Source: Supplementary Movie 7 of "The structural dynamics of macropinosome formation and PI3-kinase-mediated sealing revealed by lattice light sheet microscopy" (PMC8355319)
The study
The authors film living mouse macrophages in 3D to follow membrane ruffles (plasma membrane extensions), macropinosomes (large fluid-filled vesicles derived from the plasma membrane) and PI 3-kinase (PI3K) activity, and test the effects of drugs and stimuli.

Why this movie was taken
To follow live macrophages before and after adding LY294002, a broad-spectrum PI3K inhibitor (50 µM in the methods). The cells are fetal liver macrophages. Green is Mem-mNG, a plasma membrane marker; magenta is AktPH-mSc, which binds the PI3K products PIP3 and PI(3,4)P2; overlap looks pale or white. It is one panel, a tilted 3D volumetric intensity view inside a white box outline. The segments run in sequence: cell 1 untreated for about 9 min, the same cell after drug addition, a second cell from about 9 min of treatment, and a third from about 18 min. Labels name the cell and condition; the clock (apparently min:s) runs from 00:00 to 28:05. Volumes in the study were taken every 5-10 s; box size is not stated.

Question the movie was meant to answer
How do the cell surface and the AktPH-mSc signal compare before and at different times after the inhibitor is added?

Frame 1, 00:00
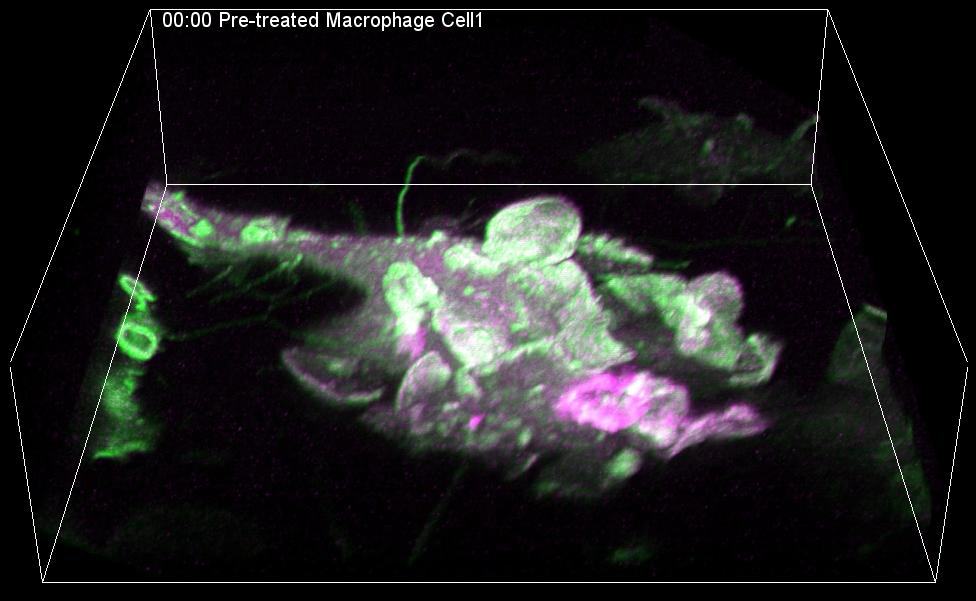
This macrophage samples its surroundings by macropinocytosis: actin pushes the plasma membrane up into sheet-like ruffles, and some of these curl, close and trap fluid in large vesicles. In macrophages and other cells, PI3K converts PI(4,5)P2 in the inner leaflet of such ruffles into PIP3, some of which is then dephosphorylated to PI(3,4)P2. These lipids recruit regulators of actin and membrane fusion that help a cup mature and seal. Mem-mNG outlines the membrane, while AktPH-mSc moves from the cytosol to wherever these lipids build up. LY294002 will block their synthesis, testing whether ruffling itself needs PI3K or mainly the later shaping and closure.

Before the drug, the cell is highly active. Broad, folded ruffles and a large rounded fold stand on its upper surface, a long process extends from the body, and thin filopodia or retraction fibres project around it. PI3K signalling is patchy: AktPH-mSc far outweighs Mem-mNG in one large ruffled structure near the cell margin, plus a few small spots, whereas most other ruffles carry a more balanced mix, perhaps partly unbound cytosolic probe. That hot structure is probably a ruffle maturing into a macropinosome, but a single time point cannot show whether it will close.

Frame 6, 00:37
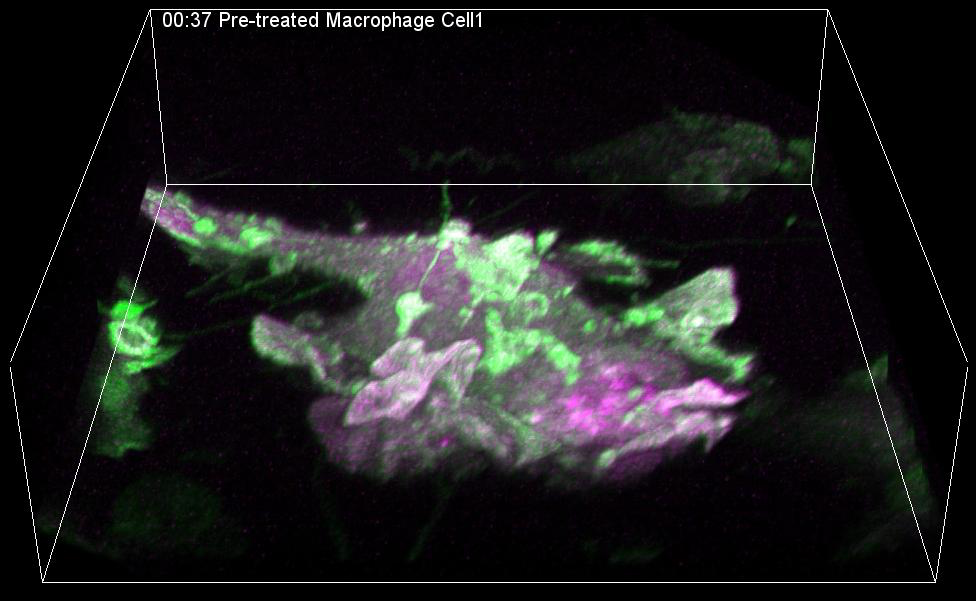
The untreated macrophage turns over its ruffles within tens of seconds, folding some back while pushing out others. The large rounded fold and the central sheet shrink and crumple into compact, Mem-mNG-rich remnants, probably because their actin support disassembles or contracts, leaving piled-up membrane with little cytosol or AktPH-mSc. Along the near margin, meanwhile, new broad sheets rise, most clearly by 00:30. They carry relatively more AktPH-mSc than the collapsing folds, consistent with fresh PI3K lipids, though enclosed cytosolic probe could contribute. The ruffle at the far right swells until about 00:15, then narrows, while the long process holds its shape, so the remodelling is local.

The intense AktPH-mSc domain breaks into weaker, scattered patches as its ruffle flattens. Phosphatases may be removing the lipids, or membrane may be spreading or being internalised. No closed macropinosome can be resolved there, so my earlier guess that this ruffle was maturing into one remains unconfirmed.

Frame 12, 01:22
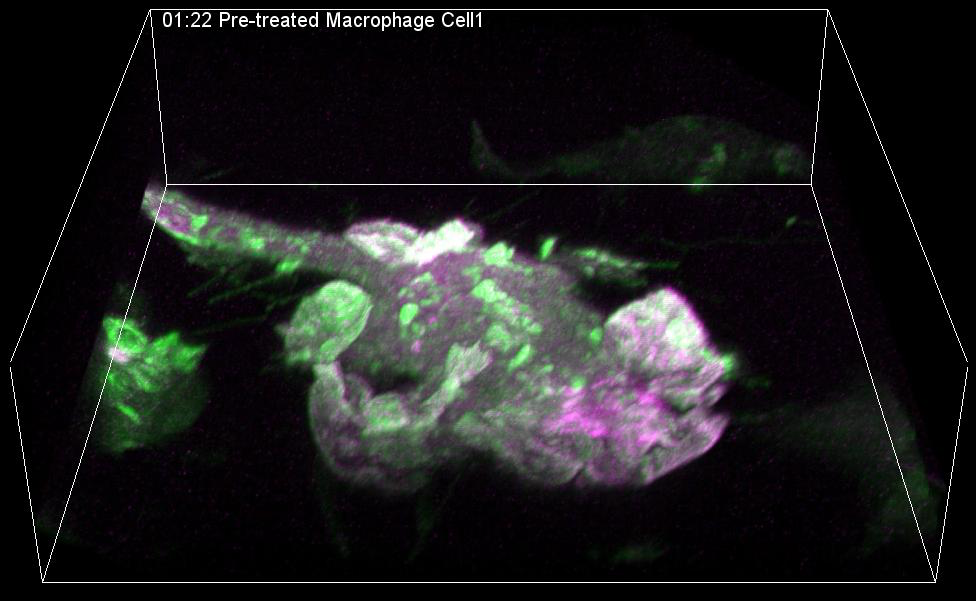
The macrophage keeps shifting where it protrudes, so its overall activity stays high while individual ruffles last only tens of seconds. Beside the base of the long process, a narrow fold spreads into a large, curved sheet within about 15 s, then shrinks slightly after 01:07. The neighbouring near-margin sheet broadens, folds, and sinks into a low, curved wall around a hollow. This could be a forming cup, but no sealed vesicle is visible. The older central folds break down into small Mem-mNG-rich remnants, continuing their collapse.

PI3K output remains local. The curved sheet carries little AktPH-mSc relative to Mem-mNG, suggesting that large ruffles can extend without strong PIP3/PI(3,4)P2 enrichment. New ruffles at the far right and along the back edge carry more of both markers; folded, stacked membrane may contribute to that brightness. The intense AktPH-mSc domain persists, briefly compacting before spreading again, so the fading I described earlier was a fluctuation rather than an end to signalling. Continued lipid synthesis probably sustains it.

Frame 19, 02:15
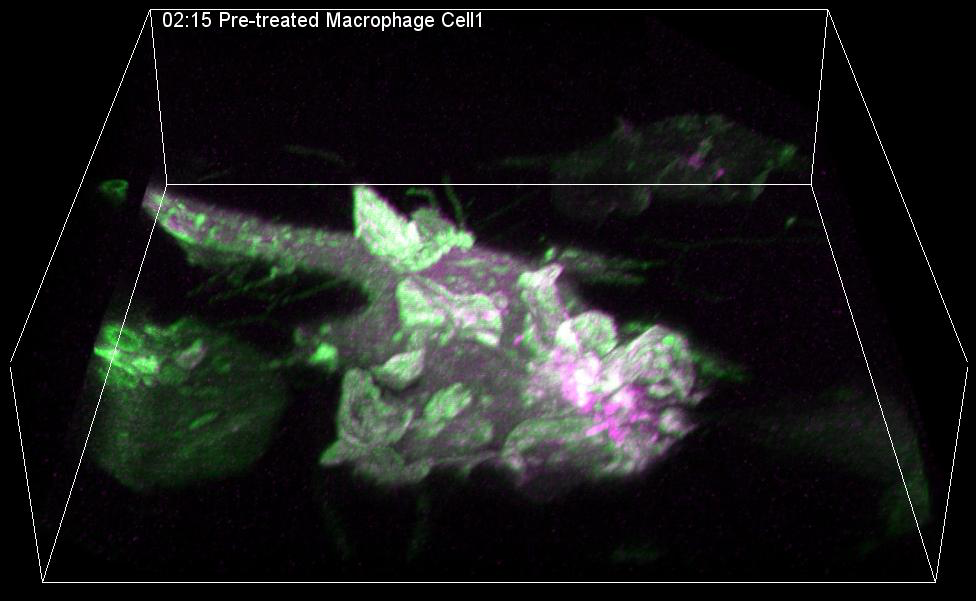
The macrophage launches a new ruffle beside its persistent PI3K-active region, and this ruffle goes through its own pulse of lipid signal after protrusion starts. A small rounded fold appears by 01:37 with fairly balanced markers. AktPH-mSc then outpaces Mem-mNG as the fold enlarges by 01:45, reaches a ratio about a fifth higher at 01:52 to 02:00, and is already easing by 02:15 as neighbouring sheets rise around it. The fold is separate from the older domain when the rise begins, so PI3K is probably responding to, and perhaps reinforcing, actin-driven protrusion; stacked membrane alone should raise both markers together. The older domain condenses into small clumps rich in AktPH-mSc, which could be tightly folded membrane or small internalised compartments; no hollow lumen settles the question.

Elsewhere, the curved sheet beside the process collapses by about 01:45, and the far-right ruffle expands until then before shrinking and crumpling. A back-edge ruffle grows into a tall sheet, and another spreads across the previously remnant-strewn centre after 01:45. The possible near-margin cup breaks into separate folds without a visible vesicle, so it probably failed to seal.

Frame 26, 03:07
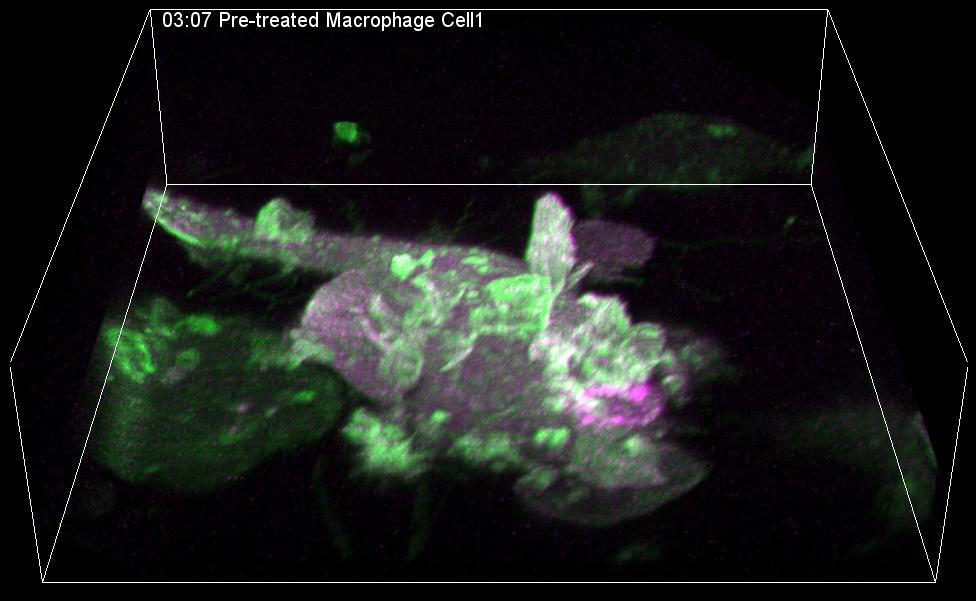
The macrophage now extends two kinds of protrusion while keeping its strongest PI3K signalling at one site. A narrow ruffle at the back edge grows into a tall, upright sheet, and a ruffle briefly swells on the long process. Meanwhile, smooth, thin lobes spread beside the process base and from the near margin. Their faint Mem-mNG and even AktPH-mSc suggest flat, actin-driven lamellae filled with unbound probe rather than PIP3/PI(3,4)P2-rich membrane. A neighbouring cell, which shows Mem-mNG but little AktPH-mSc, spreads its own thin lamella across the gap until its edge reaches this macrophage at about 03:00. The older back-edge sheet collapses mainly between 02:30 and 02:45, and the near-margin folds crumple into Mem-mNG-rich remnants.

The ruffle beside the PI3K-active region merges with its neighbours into a large rounded mass, then breaks into small folds. Its own AktPH-mSc excess has gone by about 02:37, so that lipid pulse lasted less than a minute and ended before the ruffle broke down, while the older domain persists as a compact band at its base. A small AktPH-mSc spot near the base of the tall sheet lasts about 30 s and fades by 03:07, possibly a brief PI3K burst or a small vesicle.

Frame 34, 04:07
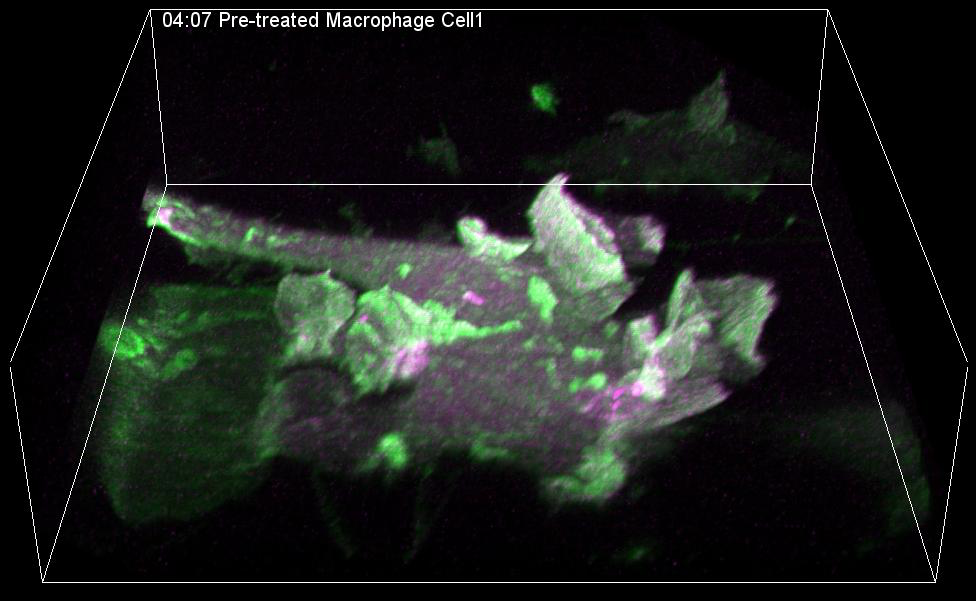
The macrophage now starts PI3K signalling at new sites while its long-lived domain fragments. By 03:30 a small AktPH-mSc-rich ring has formed at the base of the curved sheet beside the process. It keeps a darker centre until 03:45, then blurs into a patch under a folded ruffle. This is the best candidate so far for a PIP3/PI(3,4)P2-lined cup or young macropinosome, but closure cannot be confirmed. A second focus forms at the near margin from 03:22, first in a small ruffle and then as a compact spot at its root, and fades by about 04:00. The older domain shrinks to scattered puncta as its overlying folds clear, so local lipid output or ruffle membrane has probably declined.

That near-margin ruffle faces the neighbour's lamella. As the cells meet, the neighbour's edge folds up into a Mem-mNG-rich ridge between 03:22 and 03:45, and this macrophage's ruffle flattens into a thin lobe that spreads up to it by 04:07. Contact may be steering both margins, though the movie does not test this. At the far right, a thin lamella gives way to upright, ridged ruffles by 04:00, suggesting that flat lamellae can lift and fold into ruffles. At the back edge, a second sheet grows into a broad wall without a strong AktPH-mSc patch, so ruffle size and PI3K signal remain poorly matched.

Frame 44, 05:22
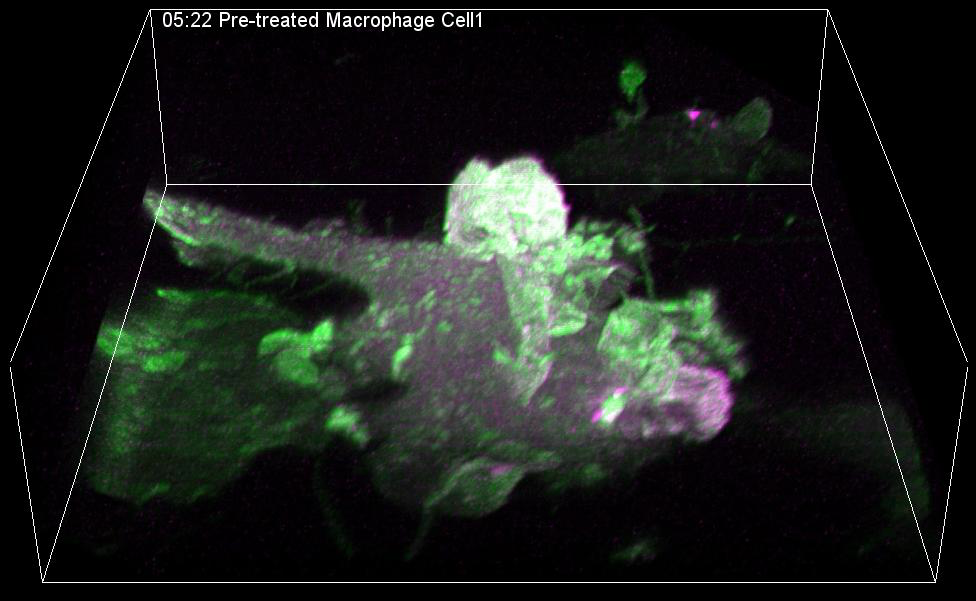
The macrophage partly rebuilds PI3K signalling in the region where it seemed to be dying out. The scattered AktPH-mSc puncta there give way by 05:00 to a broader enriched patch, and by 05:22 a rounded ruffle carries strong AktPH-mSc along its outer rim. Local PI3K activity has probably revived as new membrane protrudes, while adjacent far-right ruffles crumple into Mem-mNG-rich folds. The revival is limited: at 05:15 strongly enriched membrane covers only about an eighth of the area it did in the first minute, so signalling across the cell is waning without any drug.

At the back edge, the broad wall folds by 04:30, then joins its neighbour in a tall, two-lobed mass. Both markers brighten together, so stacked membrane and enclosed cytosol could explain this. The candidate cup beside the process collapses, and its AktPH-mSc patch fades by 04:45; with no vesicle visible, failure and internalisation remain indistinguishable. The thin lobe touching the neighbour lifts off and folds into a compact, upright ruffle by 04:45. A cluster of small round bumps shows behind it at 04:37 to 04:45, probably buckled membrane or small vesicles. A new central ruffle extends from about 04:45 with only a brief AktPH-mSc spot, again separating protrusion from sustained lipid enrichment.

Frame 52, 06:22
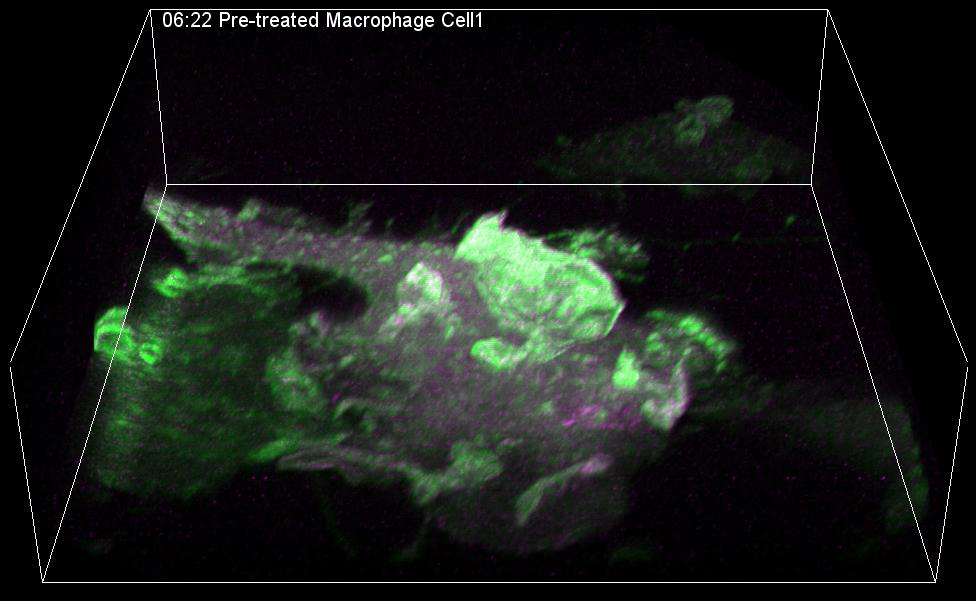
The macrophage builds its largest ruffle of this movie so far, apparently by joining separate protrusions. The two-lobed back-edge mass leans inward and the central ruffle broadens, so that by 05:45 they form one continuous curved wall. By 06:15 this wall surrounds a broad, bowl-like area, a shape that could trap fluid, but no sealed vesicle is visible. Mem-mNG dominates it, with AktPH-mSc mostly along the rim, so actin-driven extension again seems able to shape a large cup-like ruffle without broad PIP3/PI(3,4)P2 enrichment.

The revived PI3K-active ruffle curls into a cup-like arc by 05:45, then narrows as its AktPH-mSc rim weakens. Faint puncta near its base at 06:22 could be internalised membrane or residual surface lipid. Meanwhile, a new ruffle rises near the process base from about 06:15, beginning with a brief AktPH-mSc spot. The near-margin flap crumples after 06:00 while a thin lamella spreads beyond it.

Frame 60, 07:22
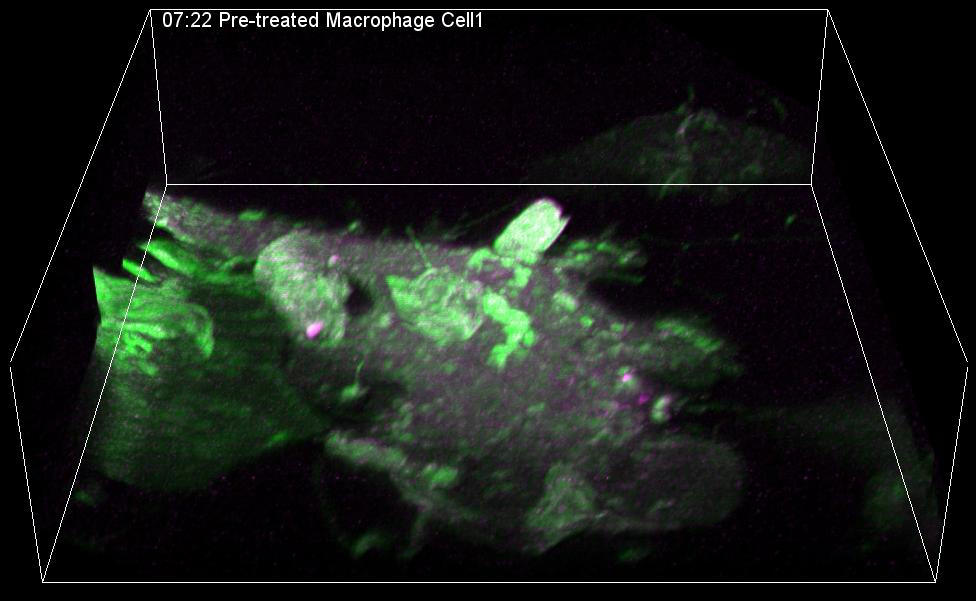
The macrophage dismantles its largest ruffle in about half a minute. The curved wall crumples between 06:30 and 06:52 into a chain of dense, Mem-mNG-rich folds, probably as its actin support is lost. No large vesicle is left behind, so the bowl most likely failed to seal. A new upright ruffle then grows from the back-edge end of this debris from about 07:00, so protrusion can restart at or beside a collapse site. The ruffle near the process base arches over by 06:45, then folds down into a crumpled mass without lasting AktPH-mSc enrichment.

PI3K signalling now concentrates in another new ruffle, in the crook between process and body. This sheet is already extending by 06:45, and a compact AktPH-mSc spot appears at its lower edge by 06:52 and persists as it widens. Mem-mNG does not rise to match, which favours real PIP3/PI(3,4)P2 enrichment over stacked membrane, perhaps in a small cup or young macropinosome, although no lumen is resolved. The older active region shrinks to small folds and a few puncta, while the flat near-margin lamella keeps spreading.

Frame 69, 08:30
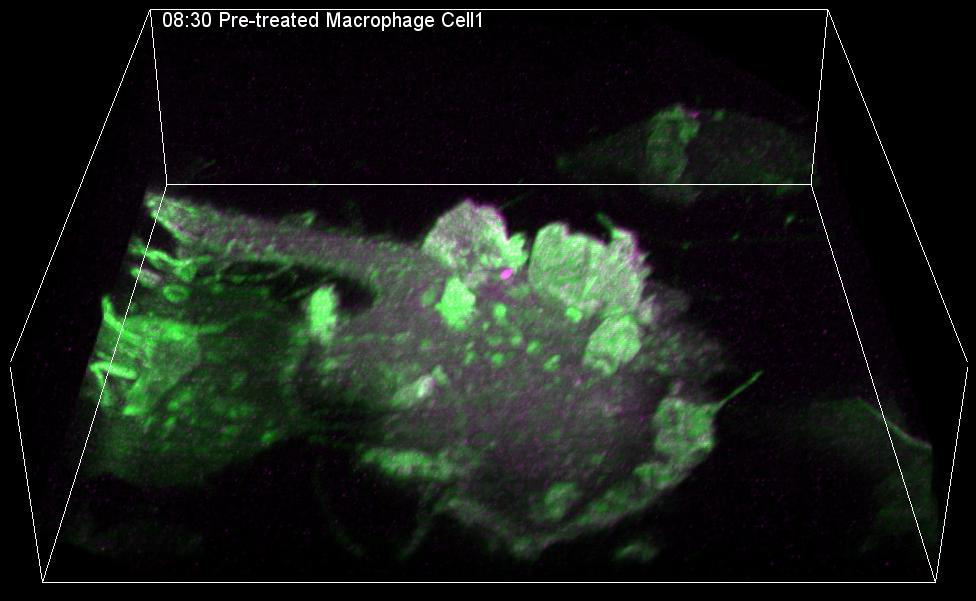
The macrophage shifts its protrusion and PI3K signalling to new sites along the back edge. Beside the upright ruffle, new sheets emerge by 07:45, grow into two curved lobes by 08:00, and join into a broad, ridged wall by 08:30 as the older ruffle shrinks. A second ruffle expands rapidly after 08:15, with AktPH-mSc along its rim and a compact spot at its base, probably a fresh site of PIP3/PI(3,4)P2 enrichment. Older central folds condense, and their debris breaks into Mem-mNG-rich dots, which could be residual surface folds or internalised membrane.

In the crook, the AktPH-mSc spot fragments by 07:45 and fades by 08:30 as its ruffle narrows; no vesicle is resolved, so closure remains unproven. The older active region also dims to a diffuse patch, then almost disappears. The flat near-margin lamella lifts into an upright fold by 08:00 and rolls back along its edge, strengthening the idea that lamellae can become ruffles.

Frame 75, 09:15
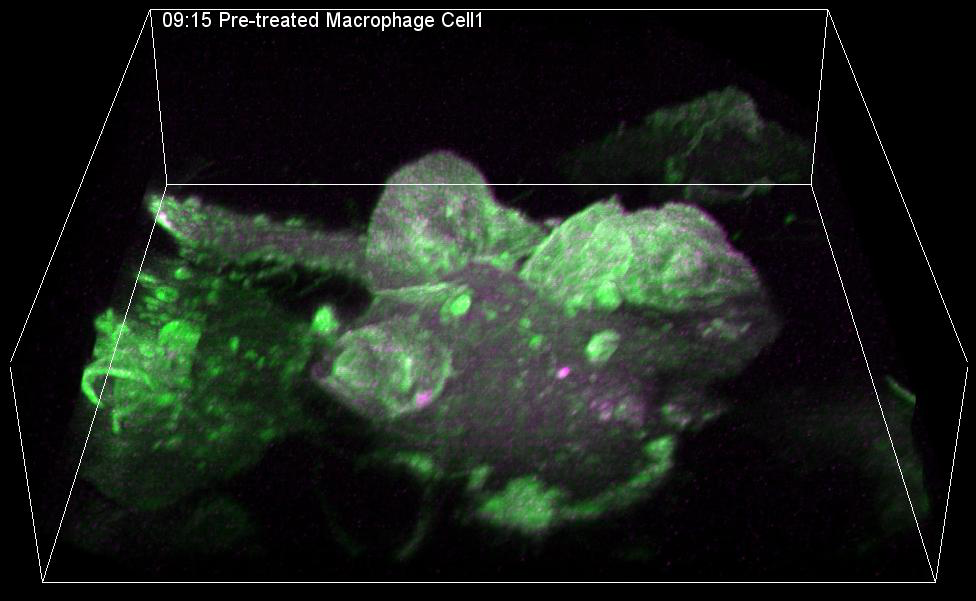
The macrophage is still protruding vigorously just before treatment, and here PI3K signalling precedes a large ruffle. On the flank facing the neighbouring cell, small folds carry AktPH-mSc streaks from 08:37 to 08:52. A ruffle then rises there and swells by 09:15 into a rounded, cup-like fold with an enriched spot at its edge. Local PIP3/PI(3,4)P2 may have helped launch it, but the sheet itself is mostly Mem-mNG, and closure is not visible. The old PI3K-active region, almost dark at 08:37, wakes again as small folds return there: its AktPH-mSc-enriched area grows about threefold by 09:15, though it stays faint. Another compact AktPH-mSc spot appears on the central body at 09:15, too new to interpret.

Along the back edge, one ruffle grows into a tall, rounded sheet even as the AktPH-mSc spot at its base fades by about 08:52, so continued extension does not need that focus. The ridged wall smooths and peaks around 09:00, then leans over. Behind it, a faint lamella spreads from 08:37 and thickens into an upright, Mem-mNG-rich ruffle by 09:15, again linking lamellae to ruffles. The near margin meanwhile retracts and crumples.

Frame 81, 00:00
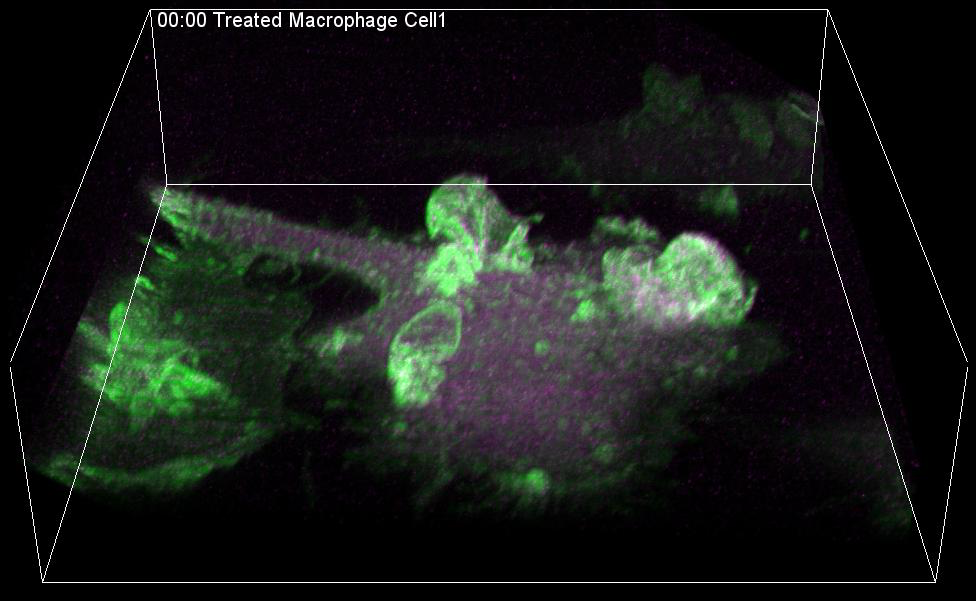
The macrophage has now received LY294002, and at treated time zero it still ruffles. On the back edge a curved sheet stands over dense folds, and a large rounded ruffle rises toward the far right. On the central body, a Mem-mNG-rich rim encloses a clear hollow, probably an open cup-like ruffle, though a single view cannot show whether it is sealed. These ruffles need not have formed without PI3K, since they may predate the drug or its full effect; the gap between segments is unknown.

The two compact AktPH-mSc spots seen before treatment are gone. The probe is mostly diffuse through the cell body, as expected if PIP3/PI(3,4)P2 falls and releases it to the cytosol. However, such spots also came and went in the untreated cell, so this is not yet proof of inhibition. A pale patch at the base of the far-right ruffle and a thin streak in the back-edge fold could be residual lipid, or folded membrane with trapped cytosol. The near-margin folds have largely flattened, while the long process persists.

